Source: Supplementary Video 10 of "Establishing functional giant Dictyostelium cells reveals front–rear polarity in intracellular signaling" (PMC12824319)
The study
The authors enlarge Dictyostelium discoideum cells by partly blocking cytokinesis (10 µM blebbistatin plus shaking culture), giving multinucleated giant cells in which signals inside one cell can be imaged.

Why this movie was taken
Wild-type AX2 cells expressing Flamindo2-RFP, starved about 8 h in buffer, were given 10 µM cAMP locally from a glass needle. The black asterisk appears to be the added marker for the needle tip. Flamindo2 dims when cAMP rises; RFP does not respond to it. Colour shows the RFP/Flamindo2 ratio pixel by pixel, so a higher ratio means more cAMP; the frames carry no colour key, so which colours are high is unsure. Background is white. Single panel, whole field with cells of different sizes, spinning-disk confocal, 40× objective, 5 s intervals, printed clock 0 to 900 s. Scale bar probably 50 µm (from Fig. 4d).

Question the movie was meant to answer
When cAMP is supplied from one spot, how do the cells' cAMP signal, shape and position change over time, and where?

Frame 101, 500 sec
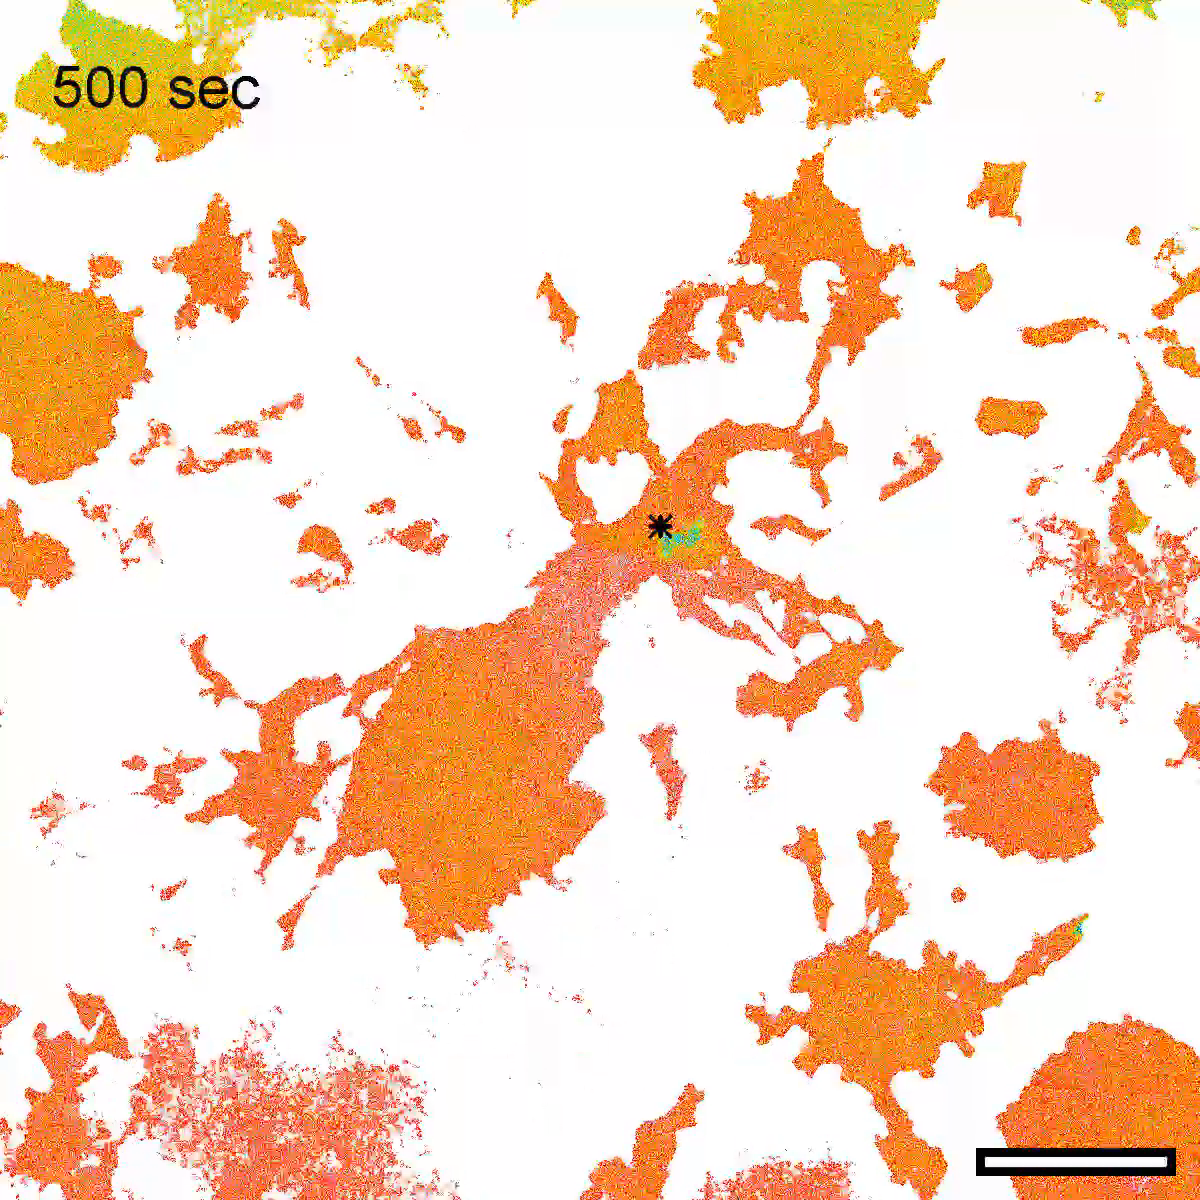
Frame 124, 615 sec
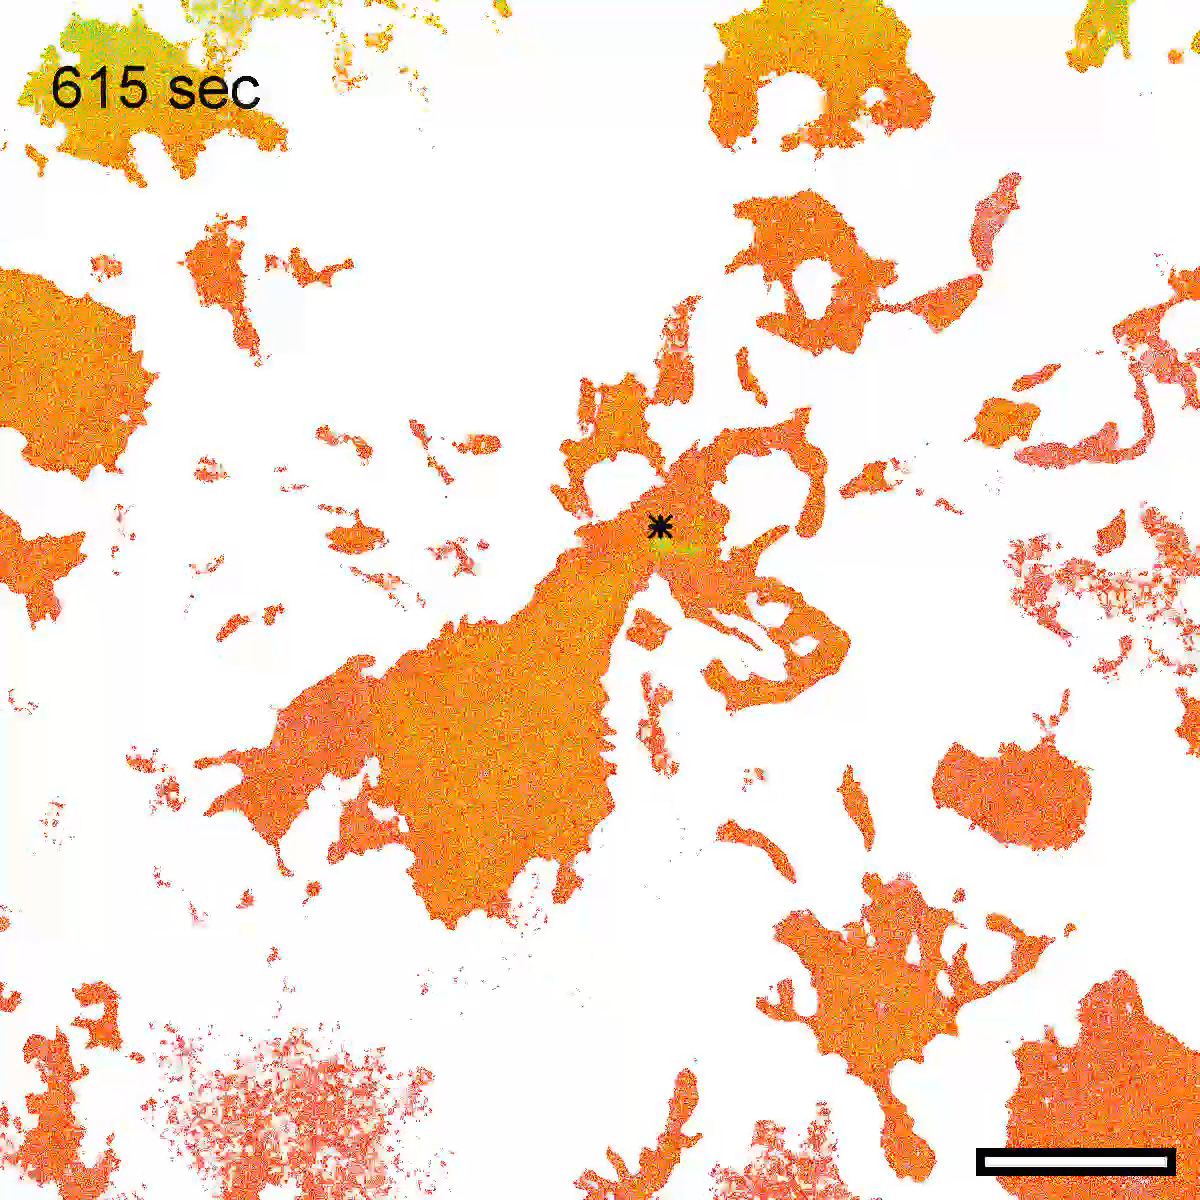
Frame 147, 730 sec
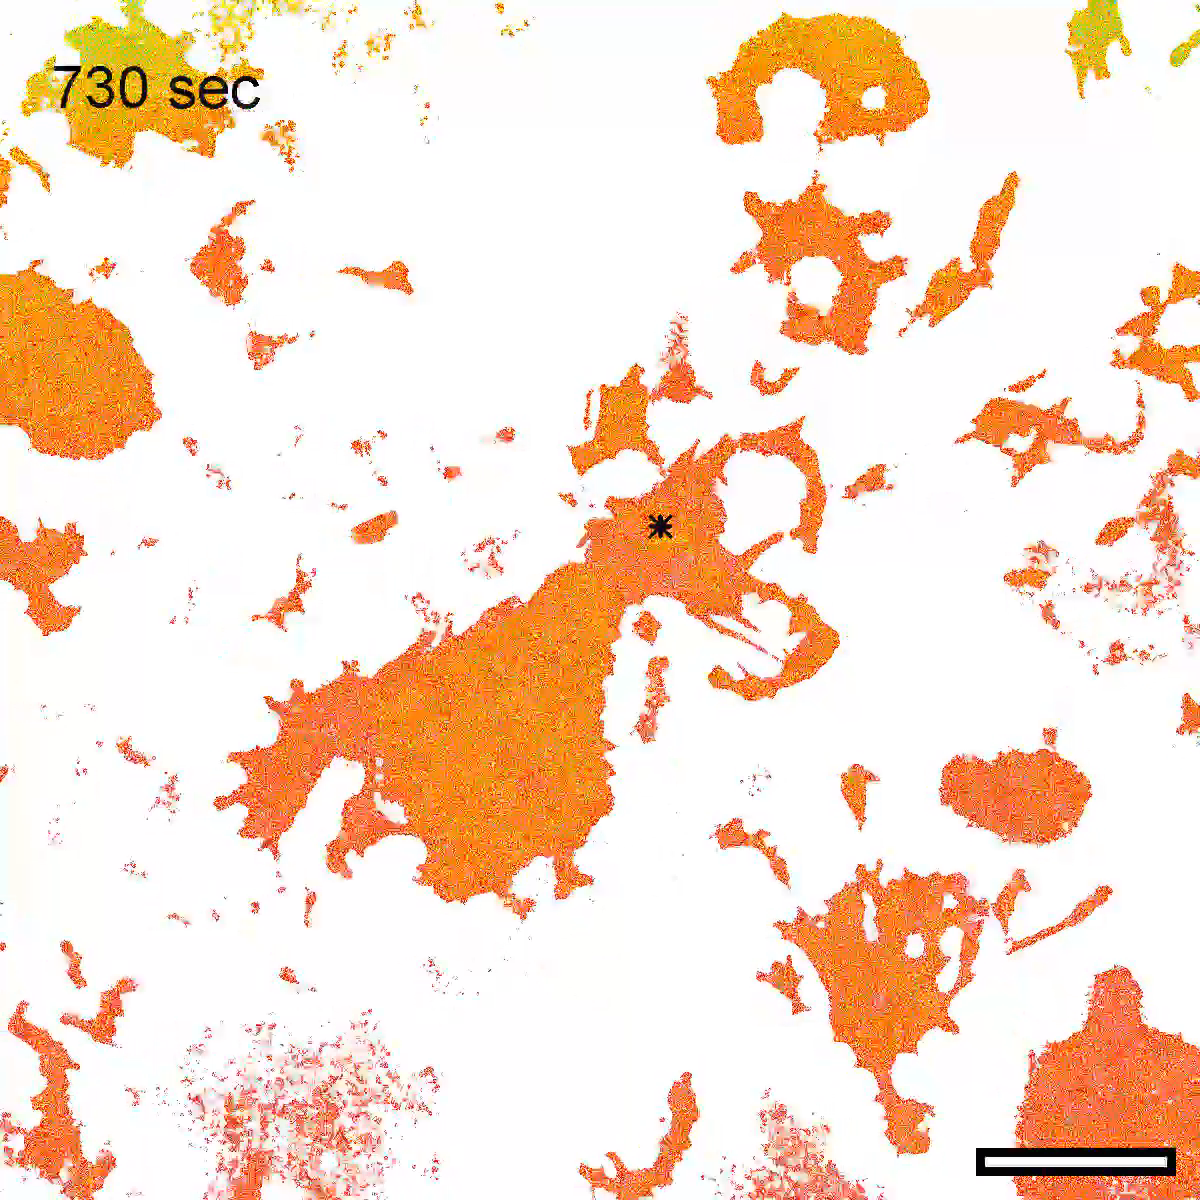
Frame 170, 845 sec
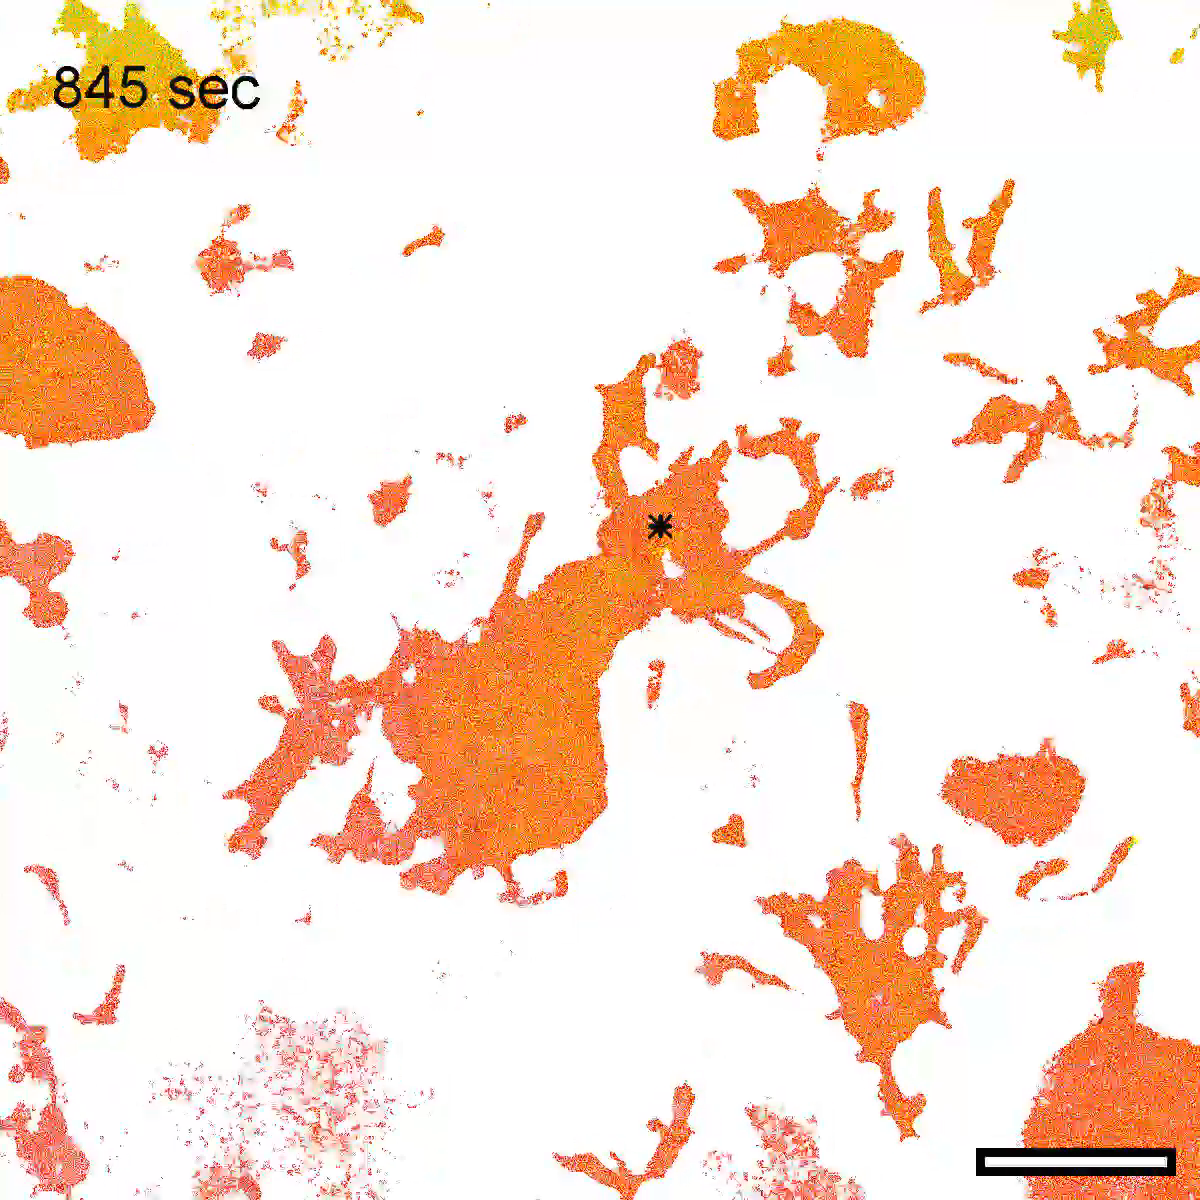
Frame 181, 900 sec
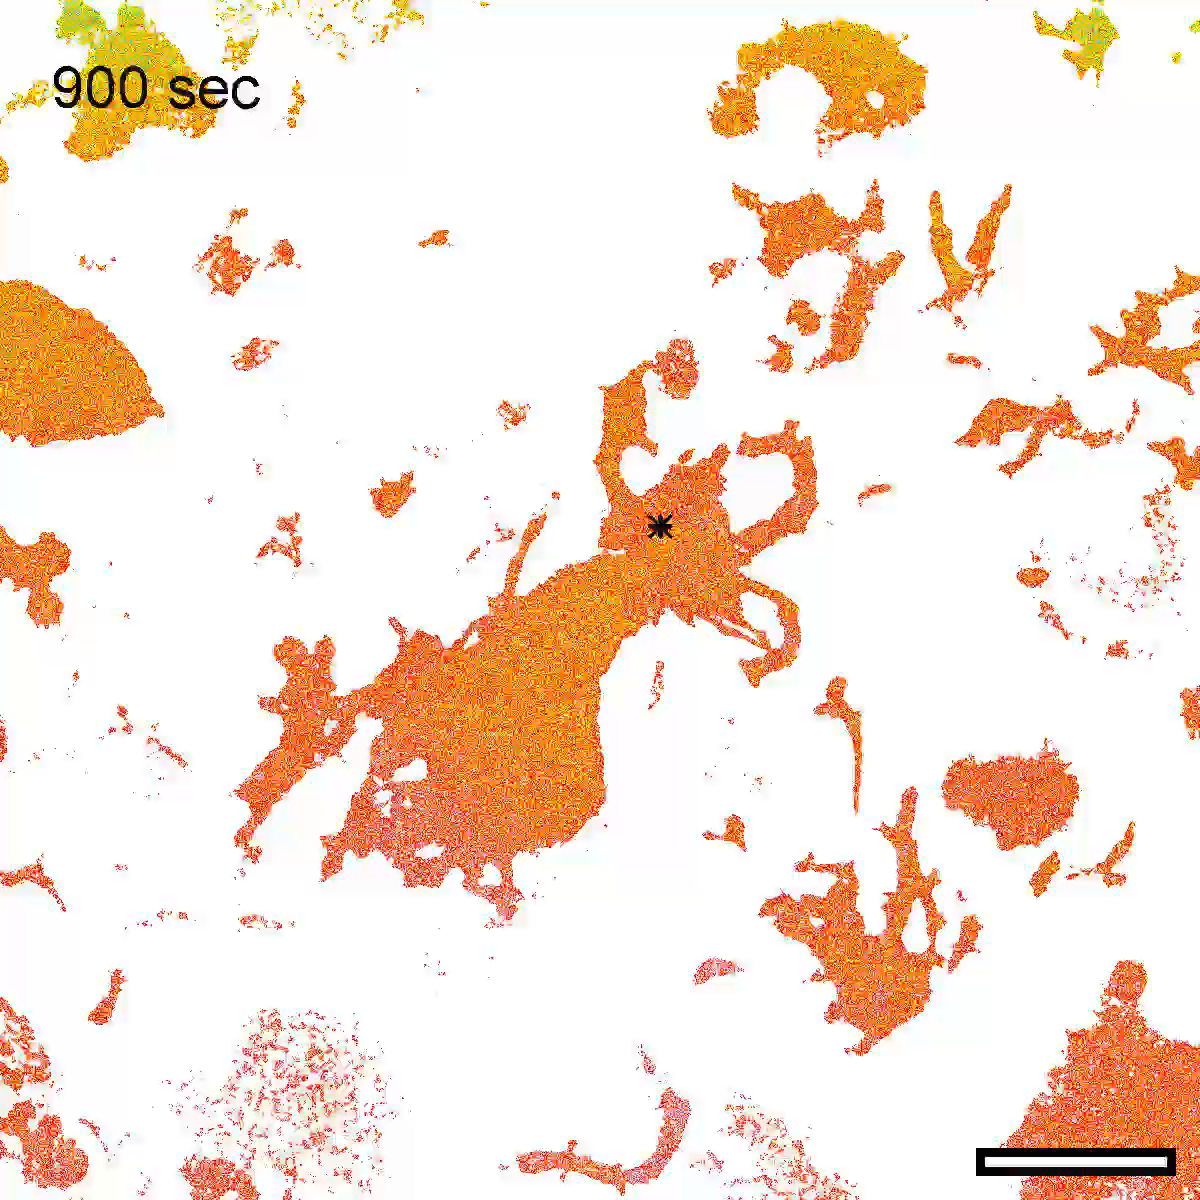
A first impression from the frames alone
One cytoplasm responds at the rear while the needle-facing front stays quiet, although the front had longer to recover. Seen: the wave arriving from the far left shifts the RFP/Flamindo2 ratio in the flank and rear from about 845 s and starts to recover there by 900 s, while the front and neck stay unshifted. The front led the earlier wave (about 440-540 s, recovered by 560-590 s) and the rest of the body followed. Inference: ordinary refractoriness from that wave should have released the front first, so it does not easily explain a silent front. Steady needle cAMP may keep cAR1 adapted there, giving one cytoplasm regions of different excitability. The wave may also simply not have arrived before the movie ends, and thin cytoplasm at the rear may exaggerate the shift.

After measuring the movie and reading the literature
Two cAMP waves each fill half a cell
In one giant amoeba (1 of 1 cell, one pair of signals), a first cAMP signal filled mainly the half facing a cAMP needle, and about six minutes later a second signal entered from the opposite side and had gone little past the middle when the movie ended; why the front stayed quiet is untested.

This rests on one cell and one pair of waves (1 of 1), and no repeat was found in 4 other movies opened. The tests that would settle the cause (needle withdrawn, buffer needle, later frames, raw channels) cannot be run on these files.

A giant cell below the cAMP needle responds twice. The first response, about 440-580 s, enters from the needle side. The second, from about 800 s, follows neighbours on the left. The reader saw the rear respond late while the needle-facing front stayed quiet, and that is real. Fig. 4's key confirms that pink means higher cAMP.

The clearest measure is Supplementary Video 11, the authors' own crop of this cell on a less saturated scale. The second response raises the rear by about 1.6 colour steps and leaves the front at 0 to 0.2 by the end, with noise near 0.1. Its contour crosses from -18 to +4.5 µm, halts at 870-890 s and appears to slip back; the last values are weakened by a compression change in the final frame.

One premise needs correcting. The reader took the first wave to sweep the body. It was about 2 steps at the front and only 0.35-0.6 at the rear, and its contour also stopped short. Amplitudes of the two waves are anticorrelated across the cell (Spearman -0.82, 19 non-independent squares, one with a gap artefact). The rear had scarcely been used and needs no special explanation for responding.

Elsewhere the signal fills the cell: 3 of 3 spontaneous waves in Videos 4, 5 and 7, all of one cell, and, by eye, the needle-experiment wave in Video 8.

Why the front stayed quiet is untested. Left-hand flank cells responded twice about 285 s apart, while the front was silent 310-375 s after its own response. That counts against simple refractoriness and leaves room for needle-held adaptation. Against any special state of the front, small cells beside it rose only slightly and the right half of the field hardly responded, so it may have received little cAMP. A small front rise at 835-840 s is unexplained. Cells under the needle were flat too, which fits either view.

Thin rear cytoplasm and overlapping neighbours may exaggerate the rear edge, yet the gradient runs into the continuous body.

The paper says synthesis starts wherever receptors are activated, which covers the rear start. No passage found mentions the partial, opposed responses, and Fig. 4d,e do not plot them. Receptor adaptation (PMC10865387) offers a known mechanism. What is left as new is one cell's pair of opposed, mainly half-cell responses.

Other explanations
1. The wave had not arrived or was too weak at the front. For: right-hand cells (R cell, star, top cells) show little at 840-900 s; small cells beside the front rise only 53 to 62, against 89 in wave 1; flank-to-rear lag would put arrival near 900 s (inference). Against: the in-cell contour halts from about 880 s, and a small front rise peaked at 835-840 s. About 0.5.
2. Needle-held receptor adaptation at the front (the reader's idea). For: cells under the needle are also flat (57 to 48, against 104-109 in wave 1). Against: the same place responded strongly at 480-560 s with the needle presumably already supplying cAMP. No needle-off or buffer control: untested. About 0.2.
3. Longer refractoriness after the stronger front response. For: opposite amplitude gradients. Against: flank cells refired after about 285 s. About 0.2.
4. Thin rear cytoplasm or low intensity inflates the ratio. For: thin parts and rims are redder throughout and the rear edge breaks into holes. Against: the gradient extends into the continuous body in Video 11 and follows neighbour timing. As main cause about 0.08; needs raw channels.
5. A neighbouring cell lying over the rear. For: flank cells abut and separate. Against: the graded shift passes into the body to about +4 µm. About 0.07; needs a membrane or DIC channel.
Rivals 1-3 explain the quiet front; 4-5 would undercut the rear signal itself.

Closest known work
Nearest, opened: PMC12824319 (source). Same cell; synthesis begins at the stimulated site whatever the polarity, which already covers a rear start. Left as new: two opposed responses in one cell, each mainly confined to its own half.
PMC10865387 (opened, passages): ACA adaptation placed at or near cAR1 and persisting under continued cAMP, in populations measured biochemically; a mechanism for rival 2, not within one cytoplasm.
PMC4272253 (opened, passages): Ras adapts and does not respond to falling cAMP in normal-sized cells; quoted refractory periods 16.5 s (Ras) and 30 s (PI3K), which speak against a long front refractoriness at that level. Not cytosolic cAMP.
PMC3795335 (abstract/opening only): receptor phosphorylation controls adaptation and relay.
PMC8942472 (abstract/opening only): electrofused giant Dictyostelium cells, cortical waves in electric fields; not cAMP.
Seven searches (21-23, 28, 29, 38, 39), openly licensed papers' titles and abstracts only, gave no paper with two successive cAMP responses confined to opposite halves of one cell.

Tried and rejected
- "Front had longer to recover, the rest followed": rejected as argued, because the rear responded only weakly in wave 1.
- Whole-body sweep in this cell: rejected by the axis profile and grid spread.
- Compression artefact: noise texture changes in frames 1, 92 and 181; it makes the last-frame recovery doubtful, not the rise over about 80-100 s.
- The late rise in the box right of the needle (62 to 75) did not hold in a larger box (62 to 66) and frames show no clear pink; treated as changing cell content.
- Far-left ROIs gave gaps because moving thin cells leave the box.
- Grid method of a check fills gaps with zero and so spikes in one trace; kept only as approximate support.

